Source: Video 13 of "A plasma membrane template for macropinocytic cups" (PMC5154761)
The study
The authors image living Dictyostelium amoebae in 3D with fluorescent reporters for F-actin, its regulators and membrane signalling molecules, to ask how cells organise actin when they take up fluid by macropinocytosis. They also compare strains and mutants.

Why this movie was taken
It is one of a pair comparing vegetative (growing) cells of an axenic laboratory strain with wild-type NC4 cells. Axenic strains grow in liquid medium and lack the RasGAP NF1, which NC4 has. This file is the axenic member; its caption does not name the exact strain (Ax2 is the paper's standard). No drug treatment is mentioned. The single grey channel is the F-actin marker LimEΔcoil (brighter means more F-actin). Each frame is a maximum intensity projection of a deconvolved lattice light sheet 3D stack, in one oblique view; the red lines appear to outline the imaged volume. The printed clock is min:sec, 00:00 to 03:43, over 187 frames (about 1.2 s apart). No scale bar is visible. The authors say that image jitter comes from the microscope's Z-drive.

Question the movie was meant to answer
What F-actin structures do growing axenic cells have, how large are they, where do they lie on the cell, and how do they change over time?

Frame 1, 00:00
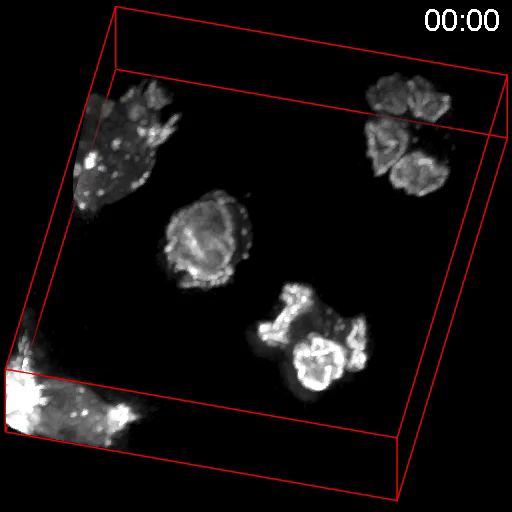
These are growing Dictyostelium amoebae, which feed by drinking: F-actin pushes a circular ruffle of membrane outward, and the cup closes to trap a droplet of medium. In other work, a patch of active Ras and PIP3 marks the cup interior, while SCAR/WAVE at its border drives Arp2/3 actin assembly that raises the rim (PMC7614961). NF1 switches Ras off, so axenic cells, which lack it, form outsized macropinosomes (PMC4374526). The movie asks how large and long-lived these structures are, and where they sit.

The cells are already heavily invested in ruffling. The central cell devotes most of its visible surface to one broad domain, with a LimE-rich rim around a weaker but still labelled interior crossed by a ridge, probably a fold or inner ruffle. Its neighbour carries three separate, intensely labelled domains, one a closed ring in this view, while the cortex between them holds little F-actin beyond small puncta. The cluster of four rimmed patches may be several cups on one dim cell. The cell cut by the volume's edge instead shows spiky projections and scattered puncta, perhaps endocytic or adhesion sites. One maximum projection cannot show which rings are open, closing or simply folded, nor whether a patch on the visible face lies on top or underneath, where axenic cells sometimes make basal actin waves (PMC7614961).

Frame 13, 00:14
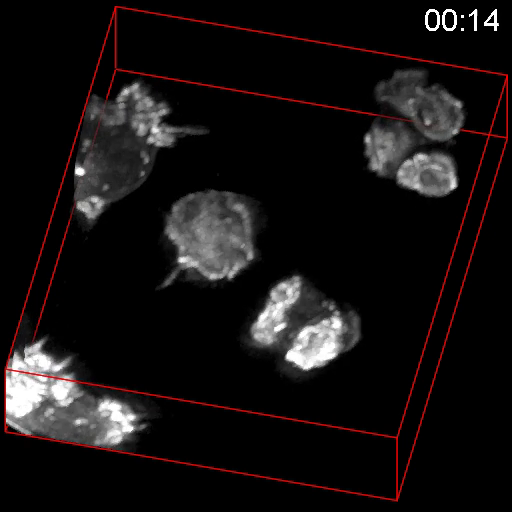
The large ruffle domains outlast this 14 s interval while the F-actin within them is remodelled, as expected if a lasting signalling patch holds each domain and its actin turns over quickly. In the central cell the internal ridge fades within about 9 s and the rim comes to border nearly the whole visible face. The fold has probably flattened or retracted; no sealed vesicle is visible.

The three-domain neighbour treats its domains independently. The ring broadens and lengthens, the dumbbell-shaped domain fills out, and the small third one loses most of its F-actin late on, probably disassembling, though turning out of view is possible. In the cluster, one domain gains an inner ring, perhaps a narrowing cup mouth.

Two cells also extend thin spikes over several seconds, probably filopodia, built from bundled rather than branched actin. The upper edge cell loses most of its puncta as its ruffles enlarge, fitting short-lived endocytic or adhesion foci.

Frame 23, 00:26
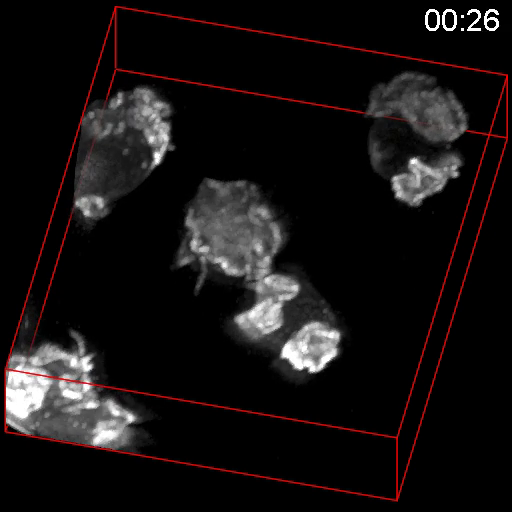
The cells are now reshaping and dismantling individual ruffle domains while others persist, which fits several separately controlled signalling patches per cell. In the four-patch cluster, one domain loses nearly all its F-actin over about 10 s, exposing dim cortex between the survivors; this strengthens the reading of one cell with several domains. The two upper domains become one continuous sheet, by fusion or by overlap in projection. The domain with the inner ring instead crumples into bright folds, so my narrowing-mouth reading is weakened: the cup may have collapsed, though closure cannot be excluded.

The three-domain neighbour keeps its large ring, now with a clearer rim around a dimmer interior, as in an open cup, while its dumbbell resolves into two lobes. The central cell and this neighbour draw together until their ruffles touch or overlap.

The upper edge cell withdraws its spike within about 6 s as its ruffle spreads along the flank. The central cell's spike persists but swings and bends, suggesting a flexible filopodium that is not firmly anchored.

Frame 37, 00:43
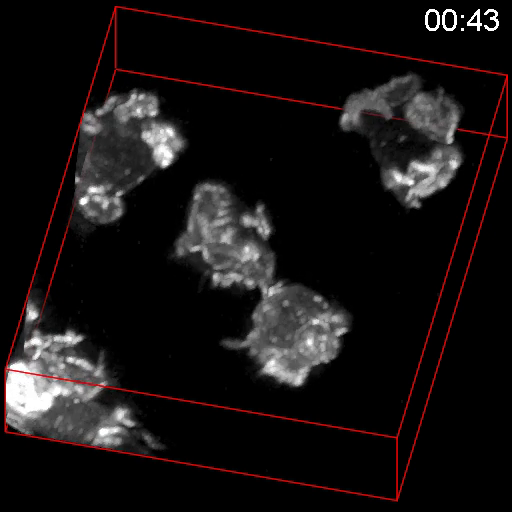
The axenic cells now break up and redistribute their large ruffle domains, and the change is fastest in the three-domain neighbour. From about 00:28, puncta appear on its formerly dim cortex while its ring and dumbbell lose intensity. Its large ring breaks into bright bars by about 00:37, and only a fainter, smaller ring outline remains at 00:43. By 00:40 the cell is rounder, with moderate F-actin over most of its surface, short projections, a spike and a new ruffle on its lower edge. Probably its signalling patches weakened and freed actin and Arp2/3 for the rest of the cortex; contact with the central cell could be a trigger, but this is untested. One dumbbell lobe dims without clearly narrowing, leaving a bright spot at its edge that then fades, as in coat loss from a closed cup, or simple collapse.

The central cell's broad domain holds until about 00:34, then divides into a rimmed lobe crossed by short ridges, an oval-outlined fold and a knobbly flank ruffle.

In the four-patch cell, the merged sheet separates into two, so overlap or only transient fusion is likely. The upper edge cell's ruffle resolves into clumps, while its small opposite ring widens, like a growing cup.

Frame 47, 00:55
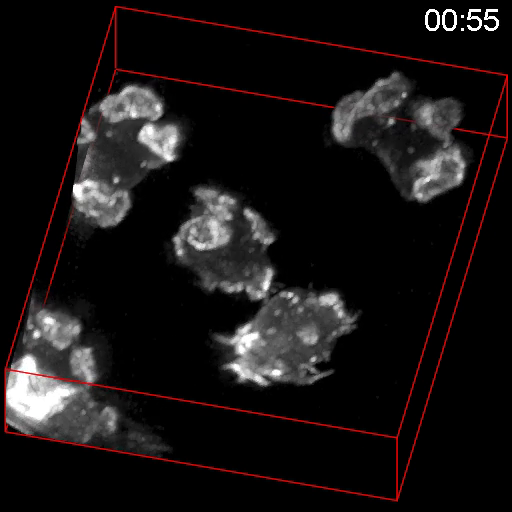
The cells now gather scattered F-actin into compact, rimmed domains, the reverse of the previous break-up. The central cell changes fastest: between 00:46 and 00:49 its broad domain clears, exposing dim cortex, and by 00:51 a ring with brighter structure inside it stands out, alongside separate edge ruffles. Most of the large patch has probably switched off, leaving a smaller cup or folded remnant.

In the former three-domain neighbour, a ring on the exposed face tightens from about 00:45 and becomes a filled spot by 00:55, as if a cup were closing or an actin coat were collapsing around a new vesicle; uptake itself is not visible. Spikes multiply around its margin, so cup loss does not shut down actin assembly elsewhere.

The four-patch cell's crumpled domain smooths into a rimmed basin, so it had probably folded temporarily rather than collapsed for good, while an adjacent domain shrinks. The upper edge cell's clumps likewise become rimmed lobes, and its opposite ring keeps enlarging.

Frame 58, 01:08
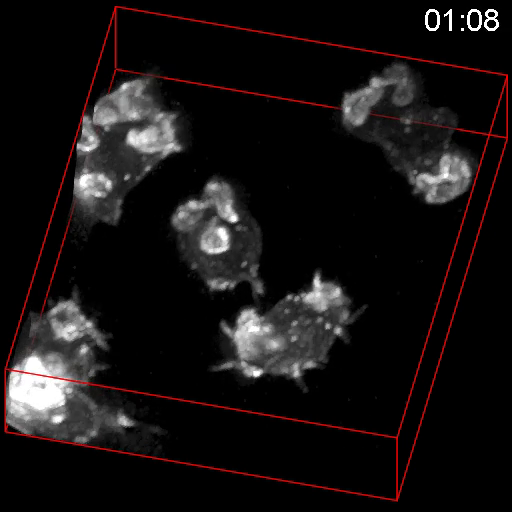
The central cell now concentrates its cup into a compact, LimE-rich ring. Between 00:55 and about 01:02 the broad oval contracts and separates from the surrounding ruffle, then holds its size, with a brighter crescent on one side by 01:06. This fits a cup narrowing toward closure or a new macropinosome still wearing its actin coat; sealing cannot be seen. Meanwhile its flank ruffle breaks into puncta that mostly fade, while two rimmed lobes form at the opposite end from the neighbour. The two cells part, leaving a thin process on the central cell, probably a retraction fibre.

The neighbour's filled spot fades within about 5 s, as expected for coat loss or simple disassembly. Its F-actin gathers into ruffles at both ends, suggesting recovery of localised patches, although spikes persist.

The four-patch cell dims its shrinking domain to a faint outline, while a small round ring stands out beside its far ruffle and its basin survives but folds. The upper edge cell's opposite ring stops enlarging: its outer part dims to a bulge beside a smaller ring, so growth did not reliably predict a larger cup.

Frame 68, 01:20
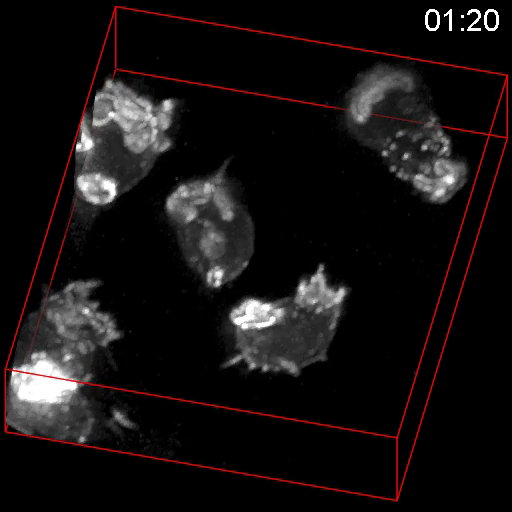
The central cell's compact ring now loses its F-actin without first shrinking. Its bright crescent fades from about 01:10, the ring stays a similar size to about 01:16, and only a diffuse patch remains by 01:20. This fits a newly closed macropinosome shedding its actin coat over roughly 10 s, although an open cup disassembling in place would look similar. The cell meanwhile retracts its thin process, forms a much smaller ring at that end, and joins its two opposite lobes into one ridged ruffle bearing a growing spike.

The neighbour clears its scattered puncta and concentrates F-actin into two ruffles, strengthening the idea that localised patches have recovered. The four-patch cell does the reverse: puncta accumulate beside its basin, which becomes lumpy and less clearly rimmed. Its small round ring also fades in place by about 01:20, a second case that fits either coat loss or local disassembly. No visible cell touches it, so contact is not needed for such dispersal.

The upper edge cell's opposite ring brightens and widens again as the adjacent bulge withdraws, so its earlier pause was temporary.

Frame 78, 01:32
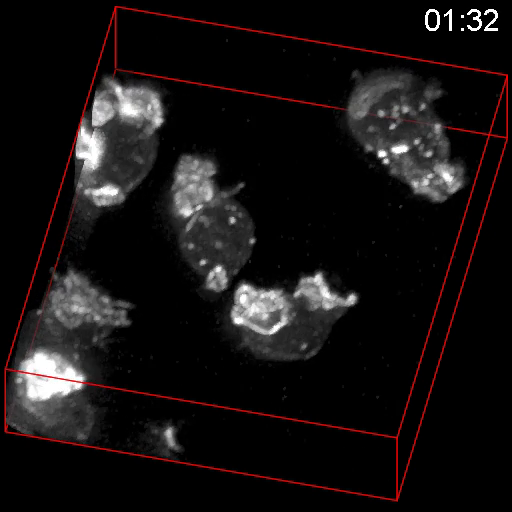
The cells now concentrate F-actin into fewer, better-defined ruffles, except the four-patch cell, which keeps dispersing it. In the central cell, the diffuse patch left by the compact ring fades by about 01:26, completing the presumed coat loss, though a sealed vesicle is still unproven. One side of its ridged ruffle fades while the other becomes a compact lobe that pushes outward by 01:32, probably by Arp2/3-driven assembly confined to a surviving patch. Small puncta appear over its otherwise dim body, perhaps endocytic sites, and the little ring at the opposite end persists.

The neighbour loses its marginal spikes by about 01:26 as one ruffle opens into a broad, rimmed basin, as expected for a growing cup. Competition for shared actin could link these changes, but this is untested.

In the four-patch cell, puncta spread toward the crescent, which dims, so dispersal now reaches both ends. The upper edge cell's opposite ring flattens into a short bar, through narrowing or tilting edge-on, while an intensely labelled domain expands where the volume cuts this cell.

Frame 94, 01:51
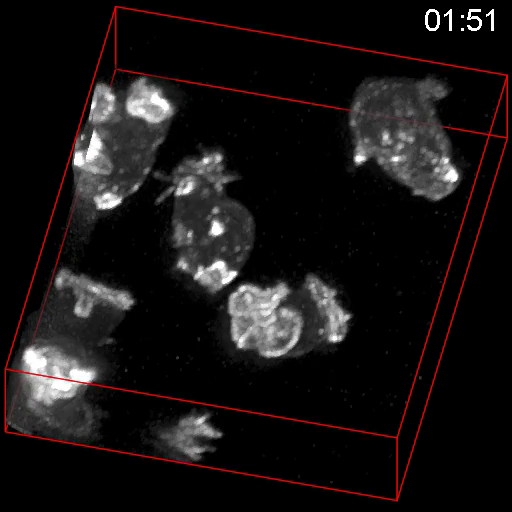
The cells are now building new cups while older ruffles thin. In the central cell, the outward lobe splits from about 01:36 into a frilly distal rim and a small basal lobe, then dims and sprouts spikes, as if its patch were weakening. Meanwhile the little ring at the opposite end widens into a brighter rimmed cup from about 01:42. A new spot appears on the dim body at about 01:45 and keeps brightening; it outgrows the surrounding puncta, so it may be a nascent ruffle.

The neighbour's basin divides into a smooth, round ring and a folded sheet beside it, probably a cup emerging from a larger domain, though overlap is possible. Its opposite ruffle straightens into a ridged sheet.

The four-patch cell loses its crescent by about 01:45; a central cluster of F-actin brightens, then breaks up, so no stable patch has re-formed there. The upper edge cell compacts a joined lobe into a rimmed domain, while its short bar persists and the bright domain at its cut face hollows into an angular outline, as if a cup were opening. Near the lower boundary, another cell extends a fan of finger-like projections.

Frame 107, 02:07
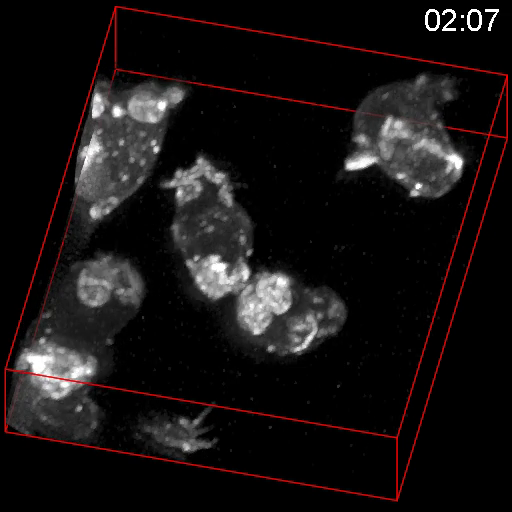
The four-patch cell now rebuilds what it had dispersed. From about 02:00 its scattered puncta give way to a central patch and a long ridge, which by 02:07 partly enclose a broad domain, while a bright, tapered projection lengthens from its flank. A signalling patch has probably re-formed, so dispersal was reversible.

In the central cell, the bright body spot shrinks by 01:58 and is gone by 02:00, so it was not a nascent ruffle; it may have been an actin burst or a short-lived endocytic structure. Meanwhile the cup facing the neighbour expands into a broad, crumpled ruffle, and spikes at the opposite end shorten, then regrow.

The neighbour's folded sheet compacts into two lobes, and its smooth ring narrows steadily, from nearly half the cell's width to about a third, as curved ridges gather inside it and a bright arc remains on its outer side. A cup narrowing around its interior would look like this, though tilting could contribute. Its opposite ruffle breaks into puncta, so dispersal can be confined to one end.

The upper edge cell's bar reopens as an elongated ring, favouring an earlier edge-on or narrowed cup; its cut-face domain fades as puncta spread over its body.

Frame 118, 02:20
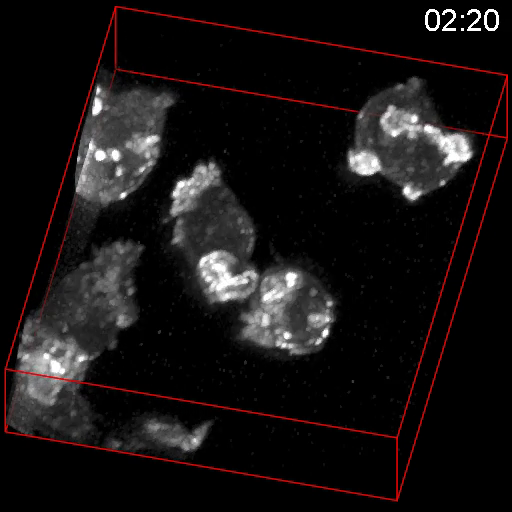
The cells again trade some cups for new ruffles, each end of a cell following its own course. The neighbour completes the narrowing of its smooth ring: by about 02:10 a small ring separates from the bright outer arc, by 02:14 it is a compact, filled patch, and by 02:20 it has flattened near the margin while the arc breaks into puncta. This fits a cup closing, perhaps near its base; in other work such closure leaves part of the patch at the surface (PMC7614961). Collapse in place is still possible, because sealing is not visible. Its two lobes shrink, and a lumpy ruffle emerges on an adjacent flank.

The central cell's crumpled ruffle facing its neighbour resolves by about 02:14 into sharply outlined, curled folds that persist, suggesting a sustained patch with actin concentrated at its lips. At its other end, the small basal lobe disappears, the spike shortens after about 02:15 and the frill gathers into a compact one-sided ruffle.

The four-patch cell clears puncta inside its new domain and condenses the surrounding ridge into clumps; its tapered projection rounds into a knob, so that was probably a small ruffle seen edge-on.

The upper edge cell loses its reopened ring by about 02:12 and then its rimmed lobe, as larger spots and a flank cluster appear. The edge cell below it spreads a ragged protrusion before its ring dissolves without first narrowing: coat loss or in-place disassembly both fit.

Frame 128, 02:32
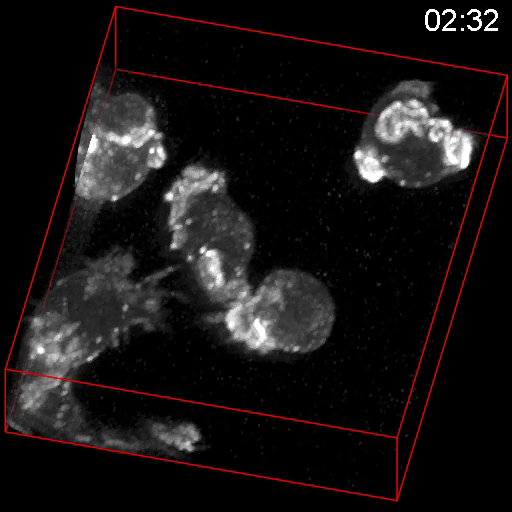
The cells now gather dispersed F-actin back into localised ruffles, most clearly in the neighbour. By about 02:28 it clears most puncta and its exposed body rounds into a smooth, dim cortex. A bright bar appears by 02:26 on the side toward the central cell, and a folded ruffle builds around it, probably because one signalling patch is now dominating.

The central cell does the opposite at that contact: its curled folds narrow to a compact oval as the arm touching the neighbour dims, so that patch was less sustained than I suggested. Its opposite frill spreads down the flank and gains a sharper outer lip.

The four-patch cell reorganises its clumps into curled, rimmed folds, fitting renewed cup formation, and loses a small spot at its margin. The upper edge cell replaces its large spots with a continuous actin band bordering a dim dome, perhaps a cup rim seen obliquely or a bleb-like bulge. The cell below converts its ragged protrusion into long spikes, probably as bundled filaments outlast the sheet.

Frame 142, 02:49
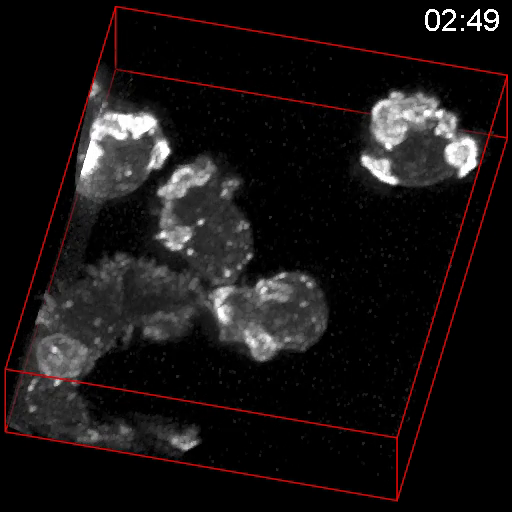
The lower edge cell now turns spiky exploration into a broad advance. Its long spikes shorten by about 02:38, then a weakly labelled, serrated sheet spreads until it meets or overlaps the neighbour by 02:49, probably driven by Arp2/3-branched actin. Where its rear abuts the bottom cell, a lumpy F-actin cluster resolves by about 02:43 into a round ring that persists, fitting a cup seen face-on or an actin-coated macropinosome; overlap hides which cell owns it.

The central cell loses its compact oval between about 02:38 and 02:46; it shortens as it fades, so closure and disassembly both remain possible. Its opposite ruffle breaks into three lobes bordering a dim dome, perhaps the discontinuous rim of one large patch.

The upper edge cell thickens and brightens its band as the dome beyond withdraws or folds under, so a transient bulge or an infolding cup fits. The neighbour's ruffle splits into a contact-side bar and a flank knob, with a new ridge on its visible face, so single-patch dominance was brief. The four-patch cell rounds one marginal fold into a ring.

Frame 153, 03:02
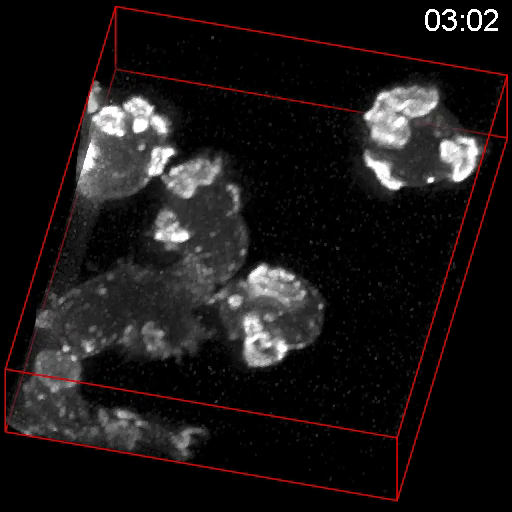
The cells now divide continuous ruffles into discrete, rimmed domains. The neighbour changes most: the ridge on its visible face widens into a broad folded basin by 03:02, while its flank knob opens into a ring around a dim interior, both fitting cup growth. Its contact-side bar meanwhile shrinks to a spot by 02:54 and dims, so actin is probably being redirected to the surviving patches.

The central cell loses the F-actin band linking two of its lobes by about 02:57, and the lobes persist separately. This weakens my single-large-patch reading and favours independent patches. Its opposite end clears bright puncta, and a weakly labelled, textured sheet spreads where that end overlaps the lower edge cell; either cell could have made it.

The upper edge cell's band splits into compact lobes from about 02:55, so it was probably more than a bulge's border. The four-patch cell sheds a lumpy arm and sharpens its remaining folds into rimmed lobes. The round ring between the lower edge and bottom cells narrows slightly, and its centre dims while its rim persists, as in a compact cup or an actin-coated macropinosome.

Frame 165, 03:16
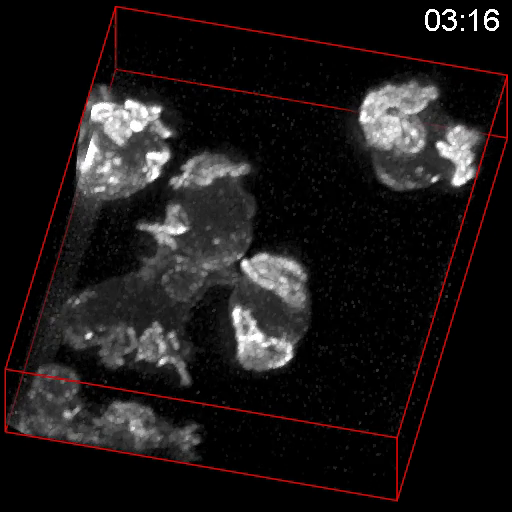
The cells now consolidate F-actin into fewer, larger ruffles as weaker patches shut down. The four-patch cell loses its crescent gradually, almost entirely by 03:16, while its large upper domain spreads and gains lobes. The neighbour's contact-side spot fades by about 03:09 and its puncta clear, leaving two opposed domains; the lower one's ring widens and its dim interior fills with label, perhaps as the cup tilts or folds.

The central cell's flank arc fades by 03:16, while the opposite lobe sends out a spike from about 03:07, consistent with independent patches. Where it overlaps the lower edge cell, a faint ring appears by about 03:14, possibly a weak cup of either cell.

The lower edge cell withdraws its sheet from the neighbour by about 03:09 and builds folded ruffles and a finger on another flank, probably by moving Arp2/3 activity to a new patch. As it pulls away, the older round ring stays behind on the bottom cell, which is therefore its likely owner, and loses its clear rim by 03:16 with little further narrowing: coat loss or disassembly both fit. The upper edge cell abruptly gains puncta at 03:16.

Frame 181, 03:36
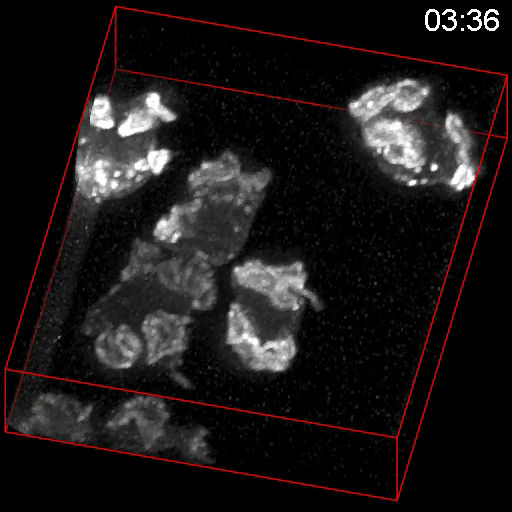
The lower edge cell now turns loose ruffles into well-defined cups. Its flank folds draw together from about 03:22, and by 03:36 one is a round ring around curled inner folds, beside an angular rimmed domain, probably because two signalling patches have separated. The faint ring in the overlap sharpens by 03:22, then crumples into a broad ridged ruffle without clear closure; it stays with this cell as the central cell's smooth edge parts from it, so it is probably this cell's cup.

The central cell withdraws its spike by about 03:26 and condenses that lobe, while its opposite ruffle widens and splits in two.

The four-patch cell divides its large upper domain by about 03:30, leaving a paired-lobe ruffle and a rimmed domain on the exposed face, as puncta brighten below. The upper edge cell similarly resolves its clumped ruffle into two compact lobes, yet its puncta persist, so patch consolidation and dispersed actin foci can coexist. The neighbour keeps both domains and grows a spike from one.

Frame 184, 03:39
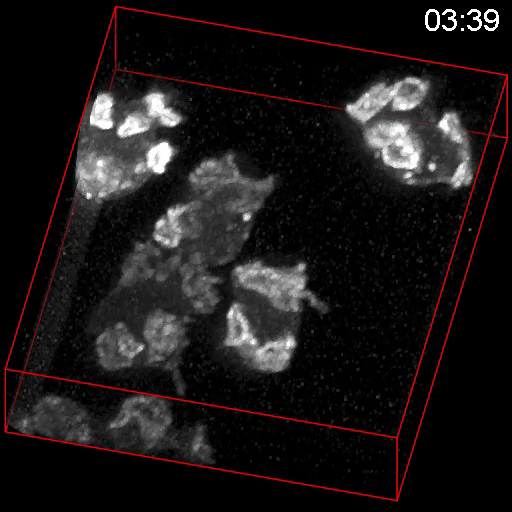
The two brightest cells now sharpen compact actin patches into hollow rings, while the lower edge cell loses cup outlines within about 3 s. In the four-patch cell, an upper lobe and the domain on its visible face each gain a bright rim around a dimmer centre, as expected if actin assembly concentrates at a cup's border. The upper edge cell's flank lobe opens into a ring by 03:38 as its body puncta dim into a diffuse patch, so the coexistence I noted was brief; released actin could feed the rims, but this is untested.

The lower edge cell's round ring loses its clear outline and keeps a bright fold on one side, while its angular domain fills in and its overlap ruffle breaks into clumps. Cup collapse or refolding fits better than orderly narrowing and closure.

The central cell develops a bright flank spot from 03:37, probably an endocytic site or local actin burst. The neighbour keeps its spike and upper domain, while one side of its lower domain hollows into an angular, rimmed lobe that starts to separate from the rest, as if one ruffle were splitting into two cups.

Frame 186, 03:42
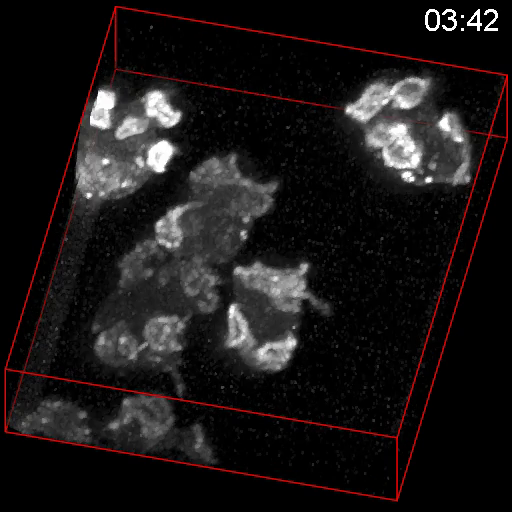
The axenic cells keep their main cups while rebuilding the F-actin within them over about 3 s, consistent with signalling patches that outlast individual filaments. The neighbour holds its upper domain and spike, but its lower domain now reads as two, a hollow angular lobe and a compact one joined only by a faint bridge, so splitting fits. The four-patch cell keeps its rimmed rings while spots brighten along its lower margin.

The lower edge cell loses the bright fold in its round domain but regains a faint outline, and its angular domain regains a clearer rim. Refolding therefore fits better than the cup collapse I suggested. In the central cell, one lobe draws out a smooth curved crest, probably a ruffle lip, while its flank spot dims and smaller spots remain nearby. That lifetime of a few seconds fits an endocytic site or brief actin burst.

The upper edge cell's flank ring persists and distinct puncta stand out again over its body, weakening my idea that dispersed actin was feeding the rims. Its momentary swelling and banding at 03:40 probably reflects stage jitter, not a cell response.

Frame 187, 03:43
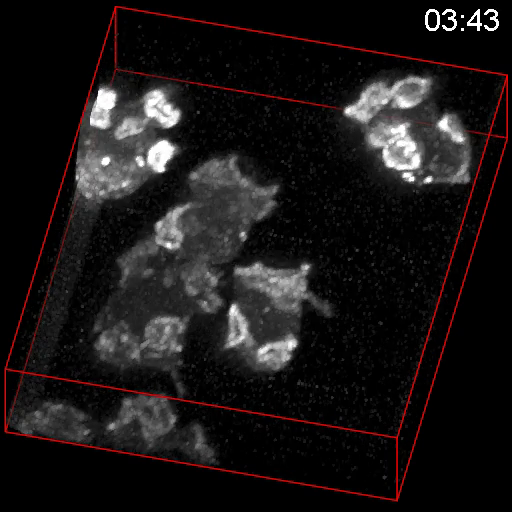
The cells keep their F-actin architecture through this last second or so. The neighbour's upper ruffle, its two lower rimmed lobes and its spike, the upper edge cell's flank ring and the four-patch cell's rimmed domains all persist, as expected if each is held by a patch that outlasts its filaments. Only the smallest structures change clearly: the central cell loses one of its two flank spots while the other remains, again fitting endocytic sites or actin bursts lasting seconds. The lower edge cell's round domain blurs again while its angular one stays rimmed, which is no more than its recent flicker.

Over the whole movie, these axenic cells carried several large ruffles or cups at once, at their ends, on their flanks and on their visible faces. Many lasted tens of seconds while being reshaped, split or dispersed. Complete cup closure was never unambiguous, and attributing the large domains to NF1 loss needs the NC4 comparison.

